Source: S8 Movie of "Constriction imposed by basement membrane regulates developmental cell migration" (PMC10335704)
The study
The authors work on the Drosophila ovary egg chamber, in which large germline nurse cells are enclosed by a single layer of follicle cells, itself wrapped in a basement membrane. They alter basement membrane components and examine the mechanics of the enclosed cells and the migration of the border cells, which move between the nurse cells.

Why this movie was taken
It is part of the laser ablation experiments on early stage 9 egg chambers. A UV laser pulse is aimed at a contact between two nurse cells, and the movement of the vertices at the ends of that contact is used as a readout of cortical tension. Membranes are labelled with Resille-GFP (shown in white). Left panel: control (ResilleGFP-tjGal4). Right panel: ResilleGFP-tj>LanB1RNAi, in which the follicle cells express RNAi against the laminin chain LanB1 to lower laminin. Images every 0.5 s; the methods state imaging from 3 s before to 10 s after the pulse; the printed clock runs from 0 to 13.5 s. Scale bars 10 µm.

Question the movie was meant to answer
How do the membranes and vertices behave after the cut, and does this differ between control and laminin-depleted egg chambers?

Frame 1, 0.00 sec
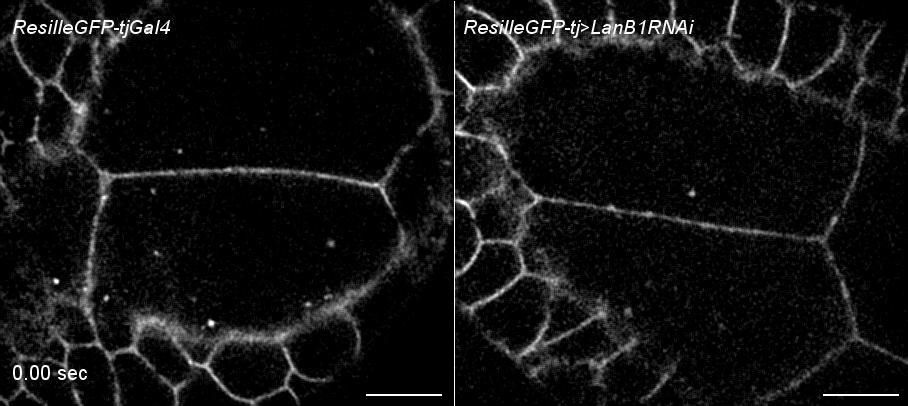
Each panel shows part of an early stage 9 egg chamber, where two huge germline nurse cells press against each other inside an epithelium of much smaller follicle cells. Resille-GFP outlines the membranes; the basement membrane, on the outer, basal side of the follicle cells, is unlabelled. The follicle cells' inward-facing apical surfaces give a fuzzy, bright border against the germline, probably because microvilli and tilted membrane blur together there.

In animal cells generally, an actomyosin cortex under the membrane pulls along each contact, and cytoplasmic pressure and neighbouring contacts balance that pull at the vertices. Cutting a contact breaks this balance, so the initial speed at which its end vertices separate reports tension relative to local drag. Because tj-Gal4 drives the LanB1 RNAi in follicle cells, any change in nurse cell recoil would be an indirect effect of the altered enclosure on the germline.

Both systems are still intact: the nurse cell contact runs unbroken for roughly 36–38 µm between two vertices in each panel. The control contact bows gently toward one nurse cell, perhaps reflecting a small pressure difference, whereas the laminin-depleted one is nearly straight. Neither shape alone measures tension; that requires the cut.

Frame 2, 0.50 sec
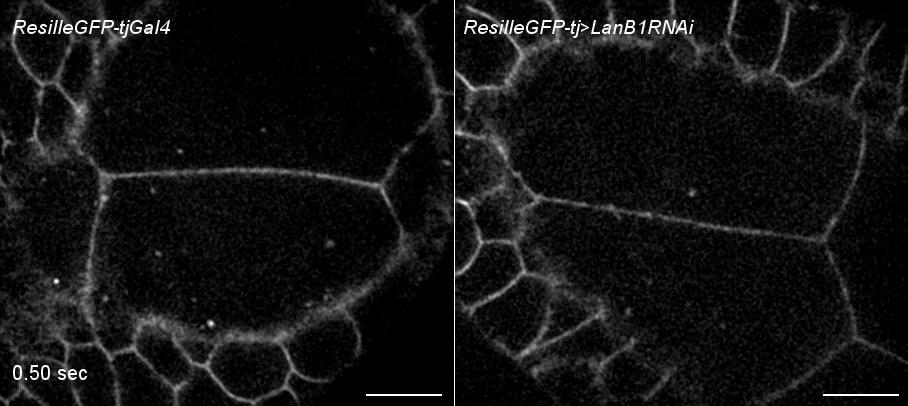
Both egg chambers stay in mechanical balance, with no sign yet of a cut. In control and laminin-depleted chambers alike, the nurse cell contact is continuous and its end vertices hold their positions to within about 0.1 µm, as expected before the pulse if imaging begins about 3 s ahead of it. The control contact also keeps its gentle bow, so whatever sustains that curve, perhaps a pressure difference between the two nurse cells, is steady over half a second.

The small Resille-GFP puncta inside the lower control nurse cell, probably membrane vesicles, barely shift, so there is no detectable cytoplasmic flow around them. The membrane signal weakens by a similar fraction in both chambers at once, which points to the recording rather than to membrane loss. This stillness gives a baseline: any rapid vertex separation after the cut should stand out from spontaneous movement. It does not mean tension is low, because balanced forces produce no motion however large they are.

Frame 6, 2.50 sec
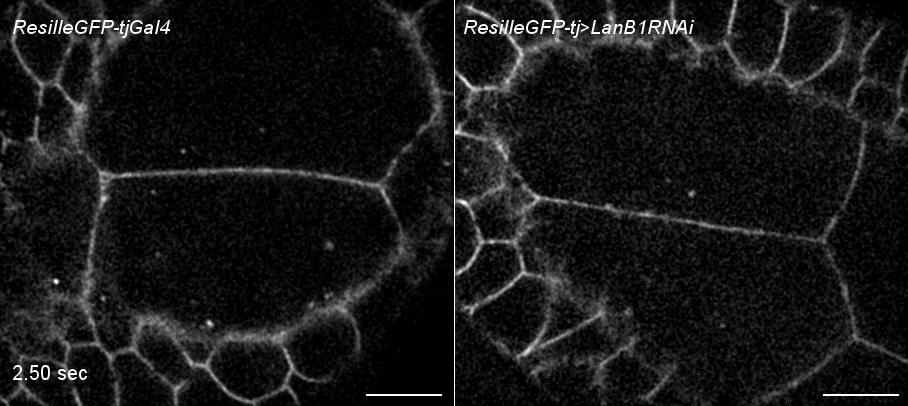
Both egg chambers remain at mechanical rest for these two further seconds, and no cut is visible. The nurse cell contact is unbroken in control and laminin-depleted chambers, and its end vertices keep their spacing with no progressive drift. The surrounding follicle cells also keep their shapes, so neither enclosure is visibly deforming the germline on this timescale. The laminin-depleted contact already carries a small side stub of Resille-GFP near its middle, perhaps a membrane fold or a vesicle docked at the membrane.

The Resille-GFP puncta in the nurse cells of both chambers only jitter or flicker slightly, without moving together in one direction. That argues against appreciable bulk cytoplasmic flow in this plane, and so against pressure between nurse cells changing quickly. Actomyosin contractility in other tissues typically fluctuates over tens of seconds to minutes, so a steady contact over about 2.5 s is expected even if its cortex is active. The longer baseline strengthens the comparison: a fast, outward vertex displacement after the pulse could not easily be put down to prior drift in either genotype.

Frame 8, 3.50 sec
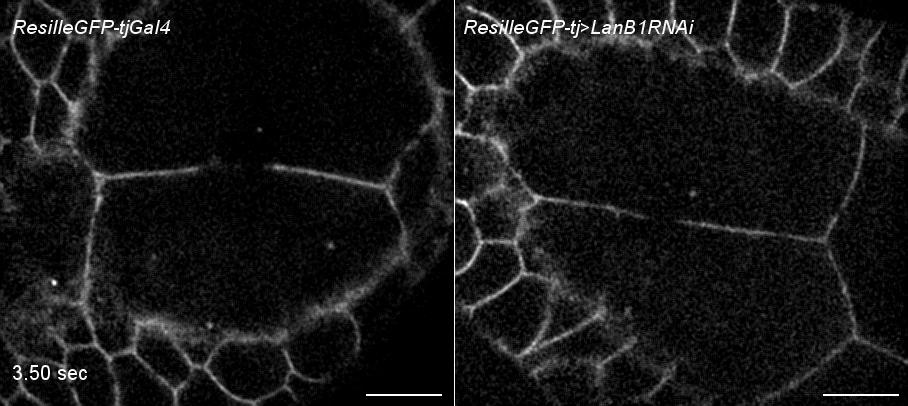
The nurse cell contact is interrupted in both egg chambers between 3.00 and 3.50 s, and the control recoils far more. Its end vertices, steady until 3.00 s, separate by about 1.4 µm within one 0.5 s step, both pulled outward to a similar extent by the neighbouring contacts now that the cut cortex no longer opposes them. Follicle cells beside one of these vertices are carried outward too, by about 0.4 µm, so the release reaches the enclosing epithelium.

In the laminin-depleted chamber the vertices separate by only about 0.1 µm, barely above their jitter before the cut, and the nearby follicle cells stay put. The remaining parts of the contact on either side of the gap do shift apart slightly, by about 0.3–0.5 µm. That suggests a little tension was released there, because bleaching alone would not move them.

The membrane gap is also wider in control, roughly 9 µm against 4–5 µm, but part of each gap may be bleaching or direct laser damage, so movement of vertices and membrane is the safer readout. The control stumps look straighter, as if the bow has partly relaxed.

The smaller recoil suggests that lowering follicle-cell laminin indirectly reduces nurse cell cortical tension, although greater local drag or a less complete cut could also limit movement, and this is one chamber per genotype. Control Resille-GFP puncta shift by no more than about 0.4 µm, so no large flow through the cut is evident.

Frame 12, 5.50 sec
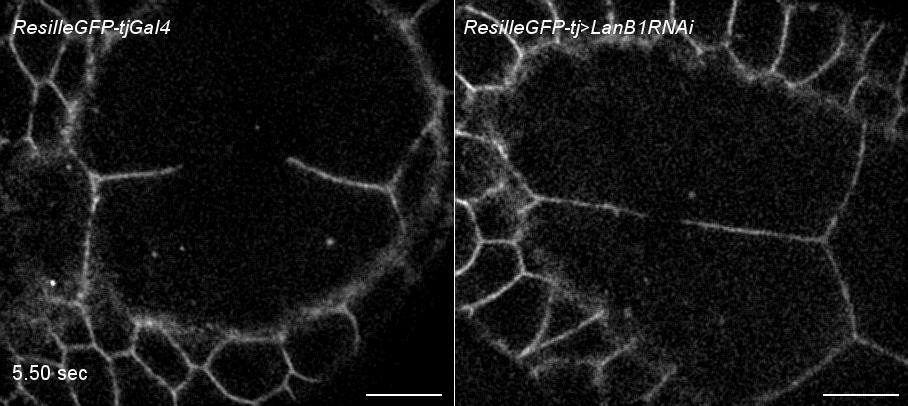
The control contact keeps relaxing, but more slowly: its end vertices separate by about another 1 µm over 2 s, compared with 1.4 µm in the first half second. This fits viscous drag and neighbouring contacts increasingly balancing the released tension. The follicle cells beside one vertex have now been carried about 0.7 µm outward, so the enclosure is yielding with it. The gap opens further, from roughly 9 to 14–15 µm, more than the vertices move, so the severed stumps are themselves shortening, probably as stretched or contractile cortex recoils along the membrane. The free end of one stump also bends toward the nurse cell that the contact originally bowed into. A pressure difference could push it there, although the sparse Resille-GFP puncta show no clear bulk flow.

In the laminin-depleted chamber, the vertices and the nearby follicle cells stay put, and the gap remains about 5 µm without progressive opening. The membrane on either side keeps its slight outward shift but gains little more. This is consistent with low tension or high drag, and an incomplete cut, with intact sheet above or below this plane, could also hold the gap static.

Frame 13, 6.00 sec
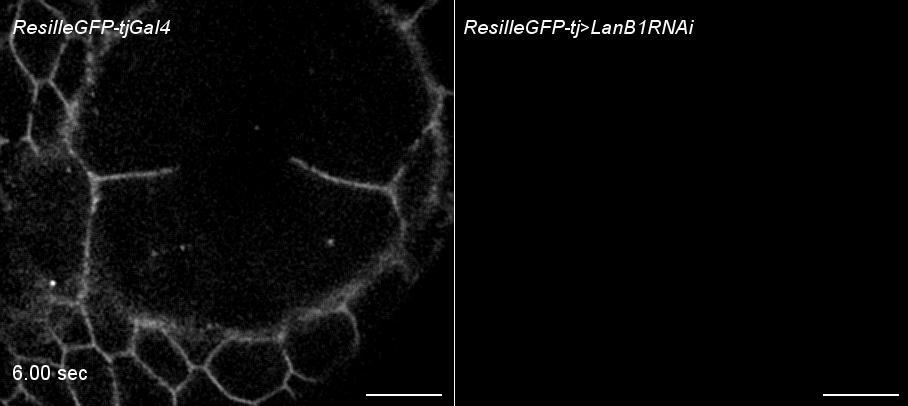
In the control chamber, the severed nurse cell contact keeps opening while its end vertices creep apart by only about 0.2 µm in this half second. The gap widens from about 14–15 to 15–16 µm, although faint tips make the exact ends uncertain and do not show which stump shortened more. The fast phase of vertex recoil is over, so the neighbouring contacts and surrounding cells now take up most of the released pull, with slow yielding still under way. Most of this step's gap widening is therefore probably local, with torn membrane and its attached cortex recoiling or being resorbed. The Resille-GFP puncta remain almost in place, so there is still no sign of bulk flow between the two nurse cells.

The laminin-depleted panel is blank at this time point, which is missing image data rather than a loss of membrane. Its vertices and gap cannot be judged here, so this step says nothing about the difference between genotypes.

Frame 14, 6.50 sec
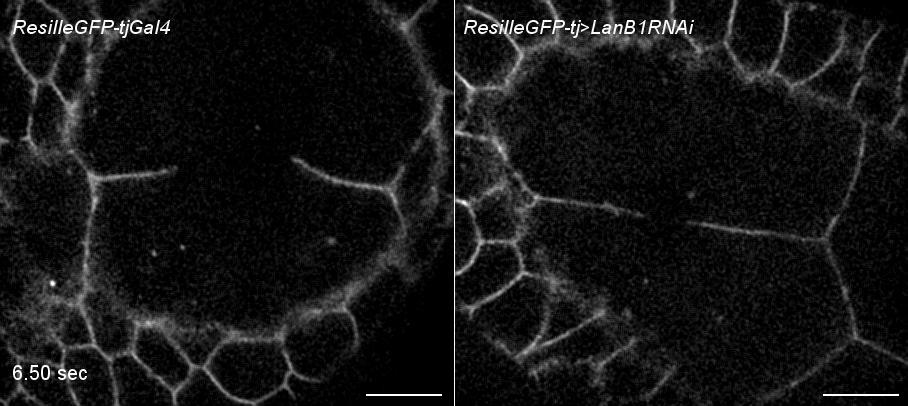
The laminin-depleted nurse cell contact remains interrupted but has not retracted nearly as far as the control. Its gap is about 6 µm, compared with about 5 µm at 5.50 s. Faint tips could explain part of that difference, but the membrane on one side also lies very slightly farther from the gap, so a little slow opening is likely; the missing image at 6.00 s hides how it happened. Both remaining segments still lie along nearly the same straight line, and the vertices stay within about 0.2 µm of their starting spacing. The small side stub on one segment was there before the pulse, so it is not a sign of damage. It is still useful as a natural mark: it sits only about 0.2 µm nearer its vertex than before the cut, showing how little the membrane has drawn back.

In control, the gap is about 15–16 µm and the vertices barely move in this step, consistent with the fast release having largely dissipated. The difference still fits lower stored tension after laminin loss, but higher drag or incomplete severing remains possible.

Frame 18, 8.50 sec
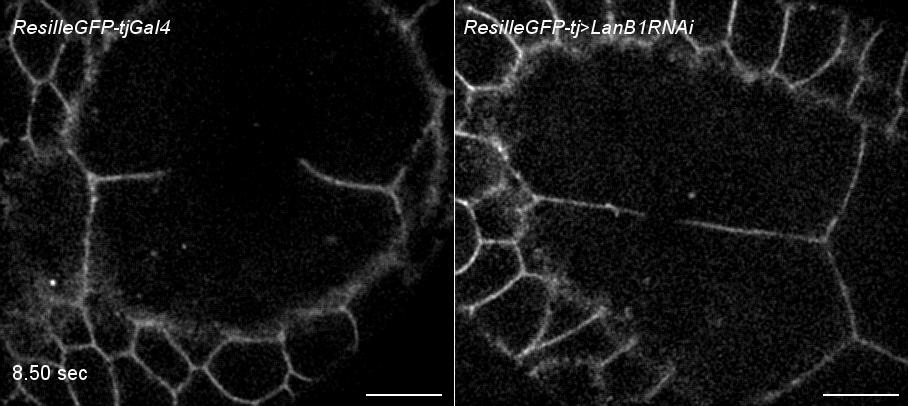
The control nurse cell contact is still opening, mainly by slow retraction of its severed edges. The gap widens from about 15–16 to 18 µm over 2 s, less than the roughly 5 µm gained between 3.50 and 5.50 s. Its vertices keep creeping apart, by about 0.4 µm over these 2 s, so the neighbouring contacts, cytoplasm and follicle cells are still yielding slowly rather than fully balanced. Because the contact is really a sheet extending above and below this plane, the retreating stumps are probably the rim of a growing hole, drawn back by residual cortical or membrane tension. The bent stump flattens near its vertex, so the curve is now confined to its last few micrometres, and the Resille-GFP puncta show no directed flow through the gap.

In the laminin-depleted chamber, the gap stays at about 6 µm and the vertices hold to within about 0.2 µm of their starting spacing, so no substantial delayed relaxation has appeared. A static gap fits low tension, but a small or incomplete wound held by surrounding intact sheet could look the same.

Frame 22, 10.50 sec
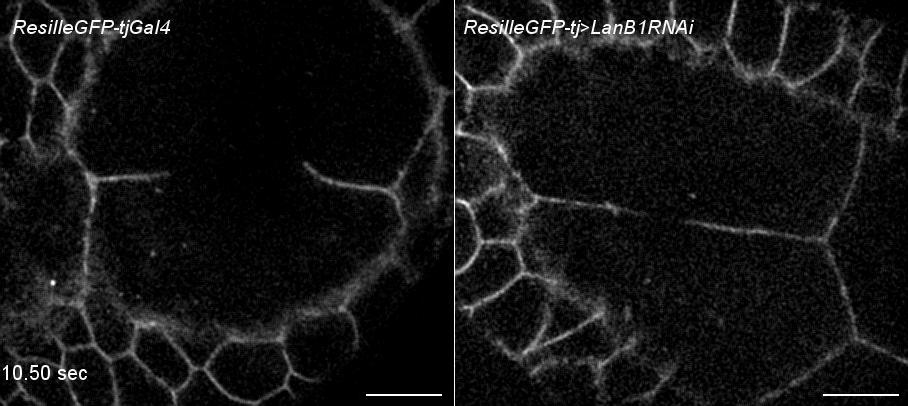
The control chamber has moved from edge retraction to slow creep. The severed nurse cell contact stays open at about 18 µm, so its edges have essentially stopped drawing back, but its end vertices still separate by about 0.2 µm over these 2 s. The steady gap suggests that intact sheet above and below this plane, or slackened cortex, now holds the rim of the hole. The continuing vertex movement suggests that neighbouring contacts and the follicular enclosure are still yielding viscously. The bent stump keeps settling, its curve shrinking toward the tip. Few Resille-GFP puncta remain traceable near the cut; one near the far vertex stays in place, which gives no sign of sustained flow but is too sparse to exclude it.

In the laminin-depleted chamber the vertices are still within about 0.2 µm of their starting spacing, and the gap remains near 6 µm with faint, uncertain tips. No substantial delayed recoil has emerged about 7 s after the cut. High drag alone would be expected to allow some slow catch-up, so this modestly favours low released tension, although an incomplete cut remains possible. Neither contact is visibly resealing.

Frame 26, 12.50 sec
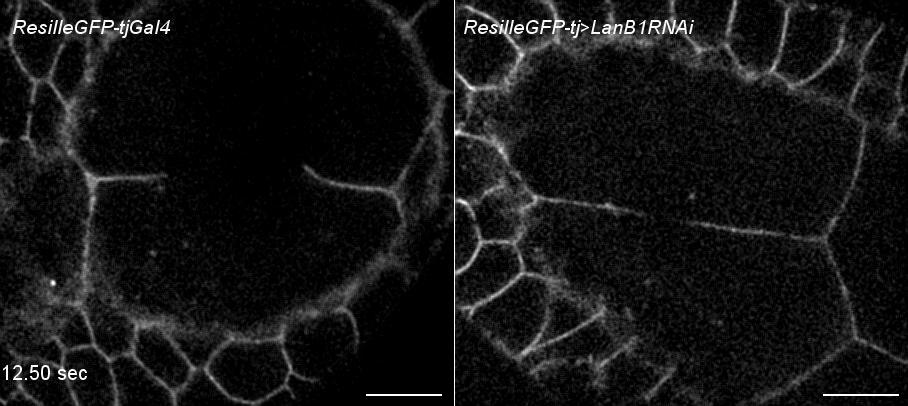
The control chamber is still yielding slowly about 9 s after the cut, while the laminin-depleted one shows almost no change. In control, the severed nurse cell contact remains open by about 18–19 µm, yet its end vertices creep apart by a further 0.2 µm over these 2 s. The surrounding contacts and enclosure are therefore approaching a new force balance but have not reached it. The tip of the bent stump settles back by about 0.4 µm, so part of that bend was probably a transient of the recoil rather than a shape held by a steady pressure difference.

In the laminin-depleted chamber, the gap stays near 6 µm and the vertices do not drift apart detectably. A Resille-GFP punctum only 3–4 µm from the gap also stays nearly in place, arguing against strong cytoplasmic flow there. Continued stillness fits low released tension, although very high drag or an incomplete cut could look similar.

Neither contact reseals. In other large cells, vesicles first plug the hole and an actin ring then draws it closed (PMC9497110). Closure typically takes tens of seconds to minutes, so this recording is probably too short to show it.

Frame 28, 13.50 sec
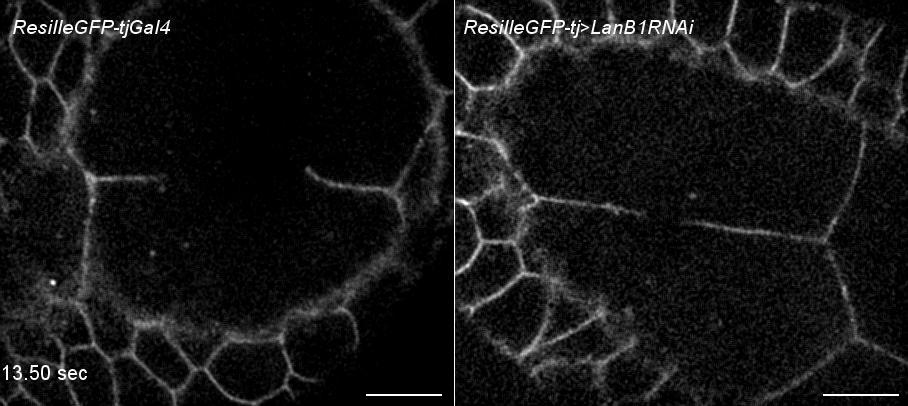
Neither egg chamber changes abruptly over this last second, about 10 s after the cut, but only the laminin-depleted one looks settled. In control, the severed nurse cell contact stays open by 18–19 µm and its vertices are still creeping, now about 3.4 µm farther apart than before the cut. Follicle cells beside one vertex end about 1 µm outward, and the bent stump has flattened to a short upturned tip. In the laminin-depleted chamber, the gap remains about 6 µm, the vertices end only about 0.2 µm farther apart and the follicle cells have not moved; neither wound reseals.

The genotypes therefore differ both in the first half second, when the control vertices sprang apart by 1.4 µm, and in the slower relaxation that added about 2 µm more in control. This fits lower nurse cell cortical tension when follicle cells make less laminin, perhaps because a softer or altered basement membrane resists the germline less, so the nurse cell cortex carries less load. The movie cannot test that link, and one chamber per genotype, with an uncertain cut in the laminin-depleted one, leaves the conclusion to replicate recoil measurements.

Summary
Each nurse cell contact is held between two vertices by balanced cortical pull, neighbouring contacts and cytoplasmic pressure, within follicle cells and an unlabelled basement membrane. From 0 to 3.00 s both chambers stay at rest. By 3.50 s both contacts are interrupted. In control, the vertices spring apart by about 1.4 µm within one frame, then slow, as expected if viscous drag and neighbouring contacts absorb the release. Their spacing grows from about 36.5 to 39.9 µm and is still creeping upward at the end. Follicle cells beside one vertex move outward with it, by about 0.4 µm at first and 1 µm in all, so the enclosure yields too. The cut edges retract separately: the gap widens from 9 µm at 3.50 s to 15–16 µm at 6.00 s and 18–19 µm at the end, with little change after 8.50 s.

In the laminin-depleted chamber, the vertices separate by about 0.1 µm at the cut and 0.2 µm overall, the follicle cells near the contact stay put, and the gap goes from about 5 to 6 µm. The membrane beside that gap shifts apart by roughly half a micrometre, so some tension was probably released. Neither contact reseals. Lower laminin from follicle cells probably reduces nurse cell cortical tension indirectly, through a changed enclosure.

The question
In control, the cut makes the vertices recoil rapidly and the membrane edges retract; in the laminin-depleted chamber, vertex movement is near the detection limit and the edges hardly retract. The 3.00 and 3.50 s frames show the initial difference, 5.50–8.50 s the slowing control relaxation, and 10.50–13.50 s its slow creep and the absence of substantial delayed recoil after depletion.

The movie clearly shows different behaviour in these two chambers, but answers only partly whether laminin loss lowers tension. Controls vary: in another control movie of the study (S7), vertices separate by about 0.3 µm in the first step and 1.5 µm in all. That is still more than in this depleted chamber, but far less than in this control. The initial speed is known only from a single 0.5 s step, and an incomplete cut or higher drag could also limit vertex movement. One end of the depleted contact abuts small follicle cells, so the local resistance may differ. Contractility elsewhere in a cell may matter too: in frog epithelium, overexpressed anillin promoted medial contractility yet slowed junction recoil (PMC6424563).

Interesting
1. One control vertex changes geometry: its two neighbouring contacts open from roughly 125° to 140° between 0.00 and 13.50 s. This fits loss of an inward pull. The corresponding laminin-depleted vertex starts at a similar angle, about 125–130°, and hardly changes, so the angle before the cut gives no sign of a tension difference. I am fairly sure of the opening, less of its exact size. Vertex angles in three dimensions across many chambers would test it.

2. One control stump bends toward the nurse cell that the contact first bowed into, most strongly around 5.50 s, then flattens until only its tip is upturned. A pressure difference relaxing through the hole, or asymmetric cortex, could cause it; I am unsure which. Imaging myosin and F-actin, with cytoplasmic tracers and repeated cuts, could distinguish them.

3. The control follicle cells move outward with one vertex while those beyond the other end hardly move. The nurse cell contact may therefore pull on the enclosure, so recoil would report the resistance of follicle cells and basement membrane as well as nurse cell cortex. The displacement is clear; its meaning is a guess. Cutting the same contact while tracking labelled basement membrane, with and without laminin, would test it.

